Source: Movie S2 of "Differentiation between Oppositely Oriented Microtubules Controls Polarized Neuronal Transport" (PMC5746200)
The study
The authors use optical nanoscopy, including imaging of single fluorescent motor proteins on cell cytoskeletons, to examine how microtubule orientation, stability and chemical modification relate to each other and to motor transport.

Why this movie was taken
It belongs to the method's development in cultured non-neuronal cells (COS7 or U2OS; which line is not stated for this movie). Cells were permeabilized and extracted with detergent, then fixed with paraformaldehyde, so the cell is no longer alive. Purified Drosophila kinesin heavy chain (residues 1-421) fused to GFP was added in buffer with ATP and paclitaxel. White signal is GFP fluorescence from the added motors; microtubules are not shown in a separate channel. Single greyscale panel, a zoom on part of one cell, imaged mostly by TIRF or highly inclined laser illumination at 10 frames/s for 16 s (160 frames; playback 4x sped up). Scale bar 1 µm.

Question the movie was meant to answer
How do the added kinesin molecules behave on a cytoskeleton that has been extracted and chemically fixed?

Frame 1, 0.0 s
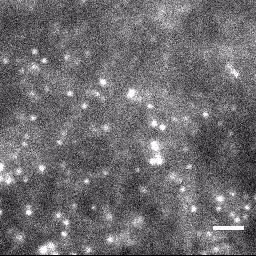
The system here is a dead cell's cytoskeleton, with added kinesin supplying the only possible motor activity. Detergent removed membranes and soluble contents, and paraformaldehyde then crosslinked the remaining proteins. The kinesin-1 fragment keeps its two motor heads and enough coiled coil to dimerize, but lacks the tail that binds cargo and folds back to inhibit the motor. On native microtubules such dimers step 8 nm per ATP toward the plus end, typically at several hundred nanometres per second for about a micrometre before detaching. Paclitaxel stabilizes the microtubules. The test is whether crosslinked tubulin still lets the heads bind, step and release; fixation could block binding, trap motors or leave walking intact.

At this moment many kinesin-GFP molecules are held near the coverslip: compact spots stand out above a haze that probably comes from freely diffusing or out-of-focus motors. The dimmer spots could be single dimers, while the few much brighter patches probably hold several motors or aggregates. One short, elongated signal about half a micrometre long may be neighbouring motors on one filament, but the spots trace no clear microtubule network. A walking motor would move less than a tenth of a micrometre per exposure, so this frame cannot distinguish walking from stuck motors, or specific binding from nonspecific sticking.

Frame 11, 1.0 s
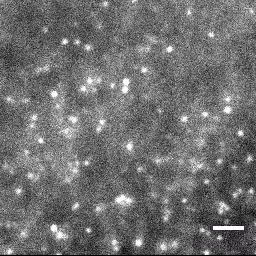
The kinesin molecules are already walking on the fixed cytoskeleton, while most others bind and leave quickly. A motor just below and left of mid-field creeps steadily along one line for roughly 0.4 µm over 0.9 s, though it dims toward the end, and motors in the upper left and lower left each advance about 0.3 µm over 0.7 s in small, same-direction shifts. All run near 0.4–0.5 µm/s, as ATP-driven stepping would, so crosslinked tubulin lets at least some dimers make dozens of consecutive 8 nm steps.

Other motors hold still for 0.7 s or more, which excludes drift. Nearly all the spots present at the start have gone by 1.0 s, yet a similar number is held near the coverslip because others have arrived. Bleaching alone would remove spots without replacing them, so binding and release probably dominate, with some molecules passing through the illuminated layer in solution. The haze and clumps fit diffusing motors or loose aggregates: the bright cluster at mid-field breaks up within about half a second, leaving a compact spot that lasts a little longer. The elongated signal noted earlier has also gone, so it is weak evidence for a filament. Crosslinking has not trapped most motors.

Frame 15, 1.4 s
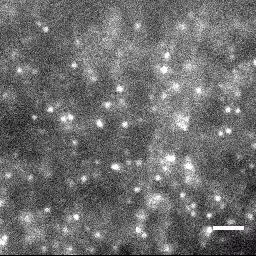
Kinesins keep making the short directed movements expected from ATP-driven stepping. Two motors about 0.3 µm apart advance the same way by roughly 0.1 µm over 0.3 s, and a separate motor in the middle-left region shifts by almost 0.2 µm over 0.4 s. That is about 0.4 µm/s, matching the walkers of the first second and within the usual kinesin-1 range. The in-line pair suggests two dimers following one microtubule, although the filament itself is unseen and these tracks are still short.

Several other motors stay put for 0.3–0.4 s, which rules out sample drift as the cause of the movement. They may be inactive dimers, motors blocked on crosslinked tubulin, or protein stuck nonspecifically. Most other spots still turn over within a frame or two, and the hazy clumps jump irregularly or disperse, as expected for material diffusing in solution.

Fixation therefore leaves at least some tubulin walkable; run length remains unknown.

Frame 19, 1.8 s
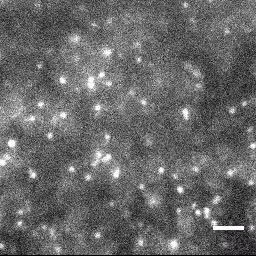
Individual kinesins continue to split into walkers and stationary motors. One dimer of a close pair in the middle-left region advances steadily by roughly 0.13 µm over 0.4 s, while its neighbour stays nearly still and then is lost. Near mid-field, another motor covers a similar distance in a different direction over 0.3 s and then disappears, by release or bleaching. Both average about 0.3–0.5 µm/s, compatible with ATP-driven stepping. A motor low in the field holds its place throughout, so neither drift nor bulk flow explains the movements; differently oriented microtubules probably do.

The stationary motor could be inactive, or blocked on crosslinked tubulin. A broader patch near it also stays put, so not every hazy signal is freely diffusing, as I suggested earlier; it may be an aggregate stuck to the cytoskeleton.

Most other motors still exchange within a frame or two. Several appear together in the upper left and persist into the next exposure, suggesting available binding sites. The visible walks remain far short of a typical micrometre-long run.

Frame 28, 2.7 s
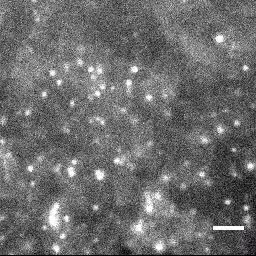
Kinesins walk in several places at once, and one low in the field now gives a clean, sustained run. It advances in small, same-direction shifts for about 0.38 µm over 0.9 s and is then lost by release or bleaching. At the lower left edge another motor covers about 0.3 µm in 0.6 s along a different line, and just below mid-field others make shorter moves before neighbours crowd them. The longer runs, at 0.4–0.5 µm/s, match the first second's walkers, and sustained progress is hard to explain by jitter. Crosslinked tubulin therefore probably supports some 45 consecutive 8 nm steps.

Other motors keep their positions meanwhile: one left of centre in the lower half stays within about 0.05 µm for the whole 0.9 s. Such pauses strengthen the case for a stuck or inactive fraction alongside the walkers.

Elsewhere, a row of signals almost 1 µm long persists for a few frames and disperses. Several motors on one microtubule could produce it, but so could a loose aggregate. The large elongated patch low in the field has only just appeared, so its binding cannot be judged.

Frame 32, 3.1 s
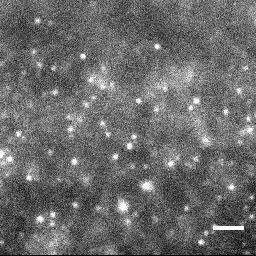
The fixed cytoskeleton keeps supporting short kinesin walks. One motor in the upper left advances in small, same-direction shifts for about 0.17 µm over 0.4 s and is still bound. Another at the lower right covers about 0.13 µm over 0.3 s along a different line, dimming partway, and is then lost by release or bleaching. Both average roughly 0.4 µm/s, matching the earlier walkers, so motors that move seem to step at an ordinary rate; the tracks are too short to measure run length.

Other motors are held throughout the same 0.4 s, including one near the right edge and one in the lower left. Inactive heads or blocked tubulin remain possible, and the movie cannot tell them apart.

The large elongated patch, which I could not judge before, shrinks frame by frame and breaks into separate spots, which fits a weakly held aggregate better than motors walking in file. A new bright cluster arrives low in the field and stays put for 0.2 s, so some aggregates do stick briefly.

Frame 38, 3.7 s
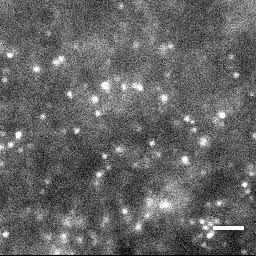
Kinesin on the fixed cytoskeleton again divides into walkers and stationary motors, and one walk is now clearly long. The upper-left motor that was still bound at 3.1 s keeps going in the same direction, so its run reaches nearly 0.5 µm in 1.2 s and continues. Just right of mid-field, one motor advances about 0.13 µm over 0.3 s and is still bound, while another about 0.7 µm away holds still for 0.2 s and is then lost. Near the right edge, a brighter motor moves roughly 0.15 µm in 0.3 s along a different line. Speeds of about 0.4–0.5 µm/s fit ATP-driven stepping.

Above mid-field, one site stays occupied for the whole 0.6 s, by a stuck motor or by successive arrivals. At the lower right, two motors become a group of several within about 0.7 µm, with some spots persisting between frames. This suggests locally accessible microtubules, though a loosening aggregate could look similar.

The bright cluster that had stuck low in the field shrinks to one compact spot within 0.2 s, then disappears, so its attachment was weak. The broad haze now nearby has only just appeared.

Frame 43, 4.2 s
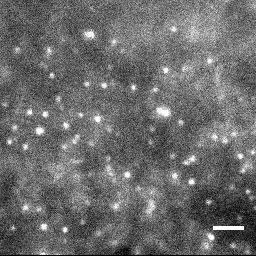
Kinesin walking continues, with three dimers moving along different lines. One motor near mid-field advances about 0.18 µm over 0.5 s, while another about 1 µm away covers roughly 0.17 µm over 0.4 s in nearly the opposite direction. A third, near the left edge, moves about 0.2 µm along its own line over 0.5 s. All average about 0.4 µm/s and remain bound. Since dimers walk only toward plus ends, the opposed pair probably follows separate, oppositely oriented microtubules, and no drift could produce it.

Beside the left-edge walker, another motor barely moves. One site above mid-field stays occupied throughout, as does one in the lower-right group while that group's other members leave. Walkable and stalled states therefore coexist within a micrometre, suggesting molecule-by-molecule differences, in motor activity or local crosslinking, rather than a uniformly blocked region.

The broad low haze, which had only just appeared, disperses within about 0.4 s, as loosely held or diffusing aggregates would.

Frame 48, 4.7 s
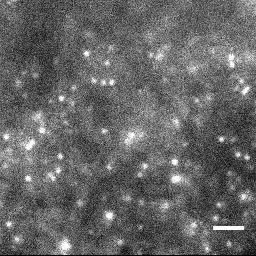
Several kinesins keep stepping along the fixed cytoskeleton, and one in the upper part has now walked for almost a full second. It has advanced steadily along one line since 3.8 s, covering nearly 0.4 µm, and dims at the end. In the right half, another motor moves about 0.22 µm over 0.5 s, while its neighbour roughly 0.3 µm ahead disappears. Near the left edge, the earlier walker is lost by 4.4 s; the motor beside it, which had barely moved, now advances about 0.2 µm along a different line. A motor can thus start or speed up after a pause, so holding still does not prove it inactive, although replacement by a newcomer remains possible. All three average about 0.4 µm/s.

Lower right, a motor about 1.6 µm from the right-half walker keeps its place throughout and dims. Above mid-field, two motors bind either side of an already occupied site, making a row about 0.6 µm long that barely moves for 0.2 s. They probably share one microtubule, but do not step freely there, for unknown reasons.

The bright cluster near the top holds its position, then fades and is gone within 0.5 s, like other weakly attached aggregates.

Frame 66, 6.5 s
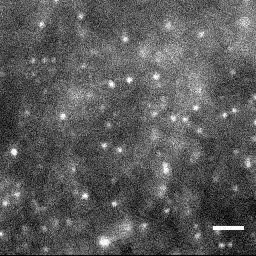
Kinesin exchange and walking continue together. Nearly all the motors present at the start are gone, yet many are again held on the fixed cytoskeleton, so binding sites remain available and fresh motors keep arriving.

In the lower right, several motors form a slanted group almost 1 µm long that lasts about 0.9 s and then clears. Within it the trackable signal moves steadily one way along the slant, about 0.33 µm over 0.8 s, on the path and in the direction that a motor took there at 4.3–5.0 s. That fits successive walkers on one microtubule or a small bundle, although crowding leaves individual identities uncertain. Away from the crowd, motors in the upper left and at the right edge each advance 0.2–0.3 µm before they are lost, and one above mid-field has covered about 0.2 µm since 6.0 s, all near 0.4 µm/s.

The row of three above mid-field breaks up within 0.3 s. Its long-occupied site was therefore not permanently blocked, although bleaching could also end the signal. A faint, curved row of spots near the right edge, just over 1 µm long, hints at another filament but is largely gone 0.3 s later. Bright clumps near mid-field also appear and disperse within a few tenths of a second, probably as loosely held aggregates.

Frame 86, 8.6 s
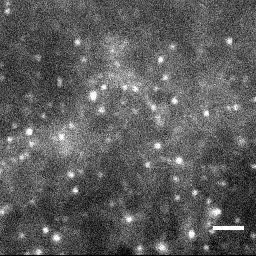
Kinesin now walks in file along one probable microtubule. In the upper right-centre, one motor advances steadily along a slanted line for about 0.56 µm from 7.3 to 8.6 s, the longest clear walk so far, at 0.43 µm/s. A second motor follows on the same line about half a micrometre behind, more slowly. Their shared path and direction make a filament with its plus end ahead of them the simplest explanation. In the upper left and near the left edge, motors cover a further 0.3–0.4 µm at the same pace. Above mid-field, a motor landing at 8.1 s takes the path and direction that another took at 3.9–4.5 s, so the track has kept one polarity and stays walkable.

Most motors present at the start have been replaced, and binding has not visibly declined, so neither saturation nor bleaching dominates. The broken column of motors almost 4 µm long at 7.2 s is mixed with haze and may join several filaments by chance, so it is weaker evidence than the repeated walks. In the lower right, bright clumps appear, shift back and forth by about half a micrometre and change shape, which fits loosely held or successive aggregates, not plus-end-directed stepping.

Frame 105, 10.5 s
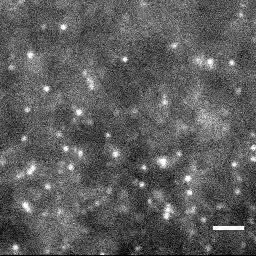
Kinesin walks lead toward one site on the fixed cytoskeleton that then holds motors. In the upper right-centre, the leading walker reaches this site at 8.5–8.6 s and is lost. Another motor occupies the site within about 0.1 µm from 9.0 to 9.8 s, and after a gap of about 0.2 s it is held again from 10.1 s to the end, changing in brightness. Successive landings explain the gap better than one stalled dimer. Because motors walk toward the site and have not been seen to walk past it, it may be a plus end, a crossing or a blocked stretch; without a tubulin label this is a guess.

From about 9.9 to 10.2 s, other motors line up with the site along a slanted path reaching about 1.5 µm; its last half-micrometre is the line just walked, which supports an accessible microtubule there. Elsewhere, one motor above mid-field and others to its left and right walk about 0.4 µm each, at 0.36–0.46 µm/s, on differently oriented lines.

Most other motors have no near neighbour 0.3 s later, where a walker should have moved only about 0.12 µm, so most visits are brief. Bright clumps near the left edge and mid-field also come and go within that time, like loosely held aggregates.

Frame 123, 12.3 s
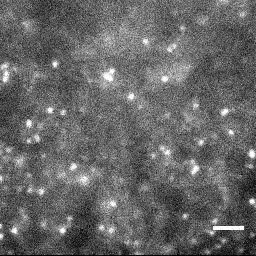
Kinesin walking and local landing continue together. Near mid-left in the lower half, one motor advances about 0.39 µm over 0.7 s; just right of centre in the lower half and at the lower right, others cover about 0.3 µm over 0.8 s. At the upper right, a motor moves 0.3 µm along a line on which another walked the same way at 3.5–4.1 s. All are near 0.4–0.6 µm/s.

In the lower left, motors occupy two places on one slanted path at 11.4 s and one at 11.7 s, form a nearly continuous streak about 1.5 µm long at 12.0 s, and still mark two places on it at the end. Repeated landing for almost a second suggests an accessible microtubule or small bundle, although an aggregate could contribute to the streak. Motors are too crowded there to tell walking from new arrivals.

The favoured site in the upper right-centre remains occupied throughout, shifting little but varying in brightness, and ends as two signals about 0.2 µm apart. At least one newcomer has probably joined it, so one stalled dimer is not the whole explanation; a slow-release or blocked stretch of tubulin is possible.

Elsewhere, a loose group of motors above mid-field at 11.1 s is gone 0.3 s later, fitting weak or transient attachment.

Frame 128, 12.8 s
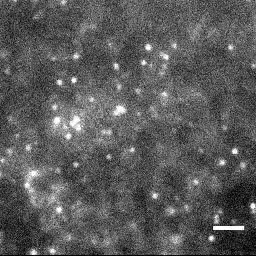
Kinesin stepping continues at an unchanged pace. Above mid-field, one motor advances in small, same-direction shifts for about 0.2 µm over 0.5 s. At the right edge another covers roughly 0.16 µm, and two in the upper left advance similarly before dimming or disappearing. Speeds of about 0.3–0.5 µm/s match the early tracks, so ATP-driven stepping has not visibly slowed after 12 s.

Less than 1 µm from the first walker, the favoured site stays occupied throughout without advancing; it brightens to about twice its usual level near 12.6 s, as if a second motor joined, then dims. Around that time, motors line up beside it again along a slant nearly 1 µm long, strengthening the case for a microtubule with one slow-release or blocked spot. Several lower-left motors also hold still for 0.3–0.5 s.

The bright left-hand cluster and the curved, hazy streak below it have only just formed, so aggregates and filament-bound motors cannot yet be separated there.

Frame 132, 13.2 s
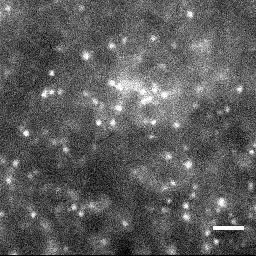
Kinesin stepping persists on the fixed cytoskeleton. Near the bottom right, one motor advances in same-direction shifts for about 0.18 µm over 0.4 s and is still bound; in the upper left, another covers a similar distance in 0.3 s before disappearing. Speeds of roughly 0.45–0.6 µm/s show no late slowing. Just above mid-field, a bright patch dims to a single compact signal that barely moves, suggesting that some motors leave while at least one stays held. The favoured upper right-centre site also remains occupied.

The left-hand cluster left unresolved earlier separates into distinct spots within 0.1 s and is lost, while the curved streak below it quickly disperses; both now look more like weakly held aggregates than walkers on a filament. A nearby slanted row about 1.7 µm long also forms abruptly and mostly clears within 0.2 s, so its alignment alone does not establish a microtubule. The hazy band now reaching the favoured site is too new to judge.

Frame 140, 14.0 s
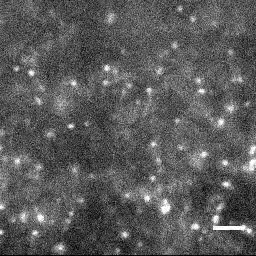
Kinesin stepping continues near 14 s. Above mid-field, one motor advances about 0.2 µm over 0.4 s, on the path and in the direction that others took at 3.9–4.5 s and 8.1–9.0 s, so this stretch has kept guiding motors one way. Left of centre in the lower half, two motors about 0.5 µm apart make small shifts in broadly the same direction, covering roughly 0.2–0.3 µm over 0.4–0.5 s; a motor walked that line the same way at 1.4–2.1 s. Speeds of about 0.4–0.6 µm/s fit ATP-driven walking with no late slowing.

In the lower right, another motor holds its place for about 0.5 s, so stalled and moving states still coexist. At the right edge, a bright group stays attached from 13.6 s and gains neighbours, probably by fresh landing or aggregate capture.

The hazy band, too new to judge before, mostly disperses within 0.1 s and leaves a few compact spots that soon change, so it was mainly a loose or diffusing aggregate. The favoured site it reached still holds a compact motor until about 13.9 s and dims at 14.0 s. With a break of only one frame, the site has been held for nearly 4 s, by one long-lived motor or by replacements.

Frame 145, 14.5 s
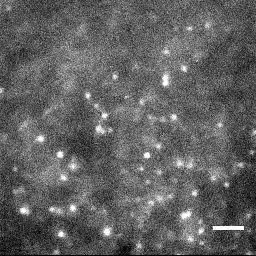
Kinesin walking, holding and release still run side by side on the fixed cytoskeleton. The motor above mid-field that was moving at 14.0 s carries on the same way to about 14.3 s, for 0.44 µm in all. In the right half, one motor advances about 0.13 µm over 0.4 s, while another, over 2 µm away, moves roughly 0.11 µm in nearly the opposite direction over 0.3 s. Both average 0.3–0.4 µm/s and remain bound. A third motor, about 1 µm from the second, keeps its place for the full 0.5 s, so drift explains neither walk; oppositely oriented microtubules probably do.

Just above mid-field, two positions about 0.6 µm apart stay occupied for 0.4 s while other motors appear between them. They probably share a microtubule on which stepping is hindered. Higher up, a motor that lands and barely moves is later joined by a neighbour.

The right-edge group loses most of its brightness within 0.2–0.3 s, but one compact motor stays at the same spot to the end, so a weakly held aggregate probably left a bound motor behind. The bright lower clump elongates, then disperses by 14.4 s.

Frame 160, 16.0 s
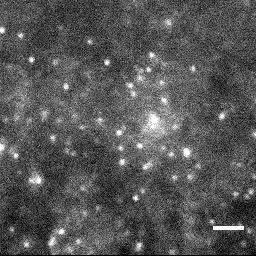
Kinesin is still landing and walking as the movie ends. Right of mid-field, one motor advances about 0.4 µm along a line from 15.0 to 15.9 s; near the top right-centre and the upper right edge, others cover about 0.3 µm over 0.8–0.9 s. Speeds of 0.4–0.5 µm/s are those of the first second.

Above mid-field, two motors at 15.0 s already sit where a straight slanted row of five, about 1.4 µm long, is filled by 15.2–15.3 s. Its members mostly hold still; most clear by 15.5 s, and motors lie near its upper part again at 16.0 s. This suggests a microtubule, although chance alignment is not excluded. The bright mid-field haze arrives too late to judge.

Over the whole 16 s, the motors' summed positions draw out a network of narrow, crossing lines that no single frame shows. Motors that reuse a stretch at different times nearly always go the same way. Fixation therefore leaves tubulin bindable and walkable, at about 0.41 µm/s, with microtubule polarity preserved. Brief visits, dimming and crowding still hide the true run length and any cost of fixation.

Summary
Added kinesin dimers land on a dead, crosslinked cytoskeleton, and many walk as ATP-driven motors should. Directed walks run from the first second to the last. Of the motors that could be followed for at least half a second, about 200 walked and about 160 held still, two distinct groups. Walkers average 0.41 µm/s with no slowing over 16 s; most tracked walks cover 0.2–0.35 µm, and the longest clear one covers about 0.56 µm from 7.3 to 8.6 s. Most landings are briefer than 0.4 s and cannot be classified. Nearly all motors seen at 0.0 s are gone by 1.0 s and replaced by others; the number bound falls by only about 15%, so exchange dominates over bleaching or permanent trapping. Single frames show no network, but the motors' positions summed over the movie draw narrow, crossing lines, as microtubules would. Bright clumps and haze usually disperse within about half a second, as weakly held or diffusing aggregates would.

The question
Yes: kinesin binds, walks on and leaves the extracted, fixed cytoskeleton. The best evidence is the steady advance of individual motors on defined lines (0–0.9, 2.6–3.8 and 7.3–8.6 s) beside motors that hold still, which excludes drift. Scrambling the frame order abolishes such tracks. Motors reusing one stretch at different times nearly always go the same way, as plus-end-directed motors on a polar track should; one path above mid-field carried walkers the same way at 3.9, 8.1 and 13.3 s. Later work uses this behaviour to map microtubule position and orientation in semi-fixed cells (PMC12718633). Walks end by release, bleaching or crowding alike, and there is no ATP-free or unfixed control, so true run length and any cost of fixation stay unresolved. The walking fraction applies only to motors that stay long enough to follow.

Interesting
1. Held and walking motors coexist within about 1 µm (4.2 s), and intermediate speeds are rare. Held dimers may be inactive, or crosslinks may block stretches of tubulin; a left-edge motor that barely moved and then advanced (4.2–4.7 s) suggests some only pause. Two groups: confident; cause: unknown. Remove inactive motors by microtubule affinity purification, then vary fixation and compare the held fraction.

2. One upper right-centre site lies where motors walk toward it: one arrives at 8.6 s, and the site then holds motors from 9.0 to about 13.9 s with short gaps. It could be a plus end where motors wait, a crossing, a lattice defect or sticky residue. Long occupancy: confident; identity: a guess. Image tubulin by super-resolution afterwards, and repeat with sparser motors.

3. Walkers sharing a stretch go one way, yet neighbouring lines about 1 µm apart can carry motors in nearly opposite directions (4.2 s). Microtubules of mixed polarity, or one that curves back, could explain this. Confident of local one-way traffic, less so of antiparallel neighbours. Build a polarity map from many sparse tracks and overlay it on tubulin.

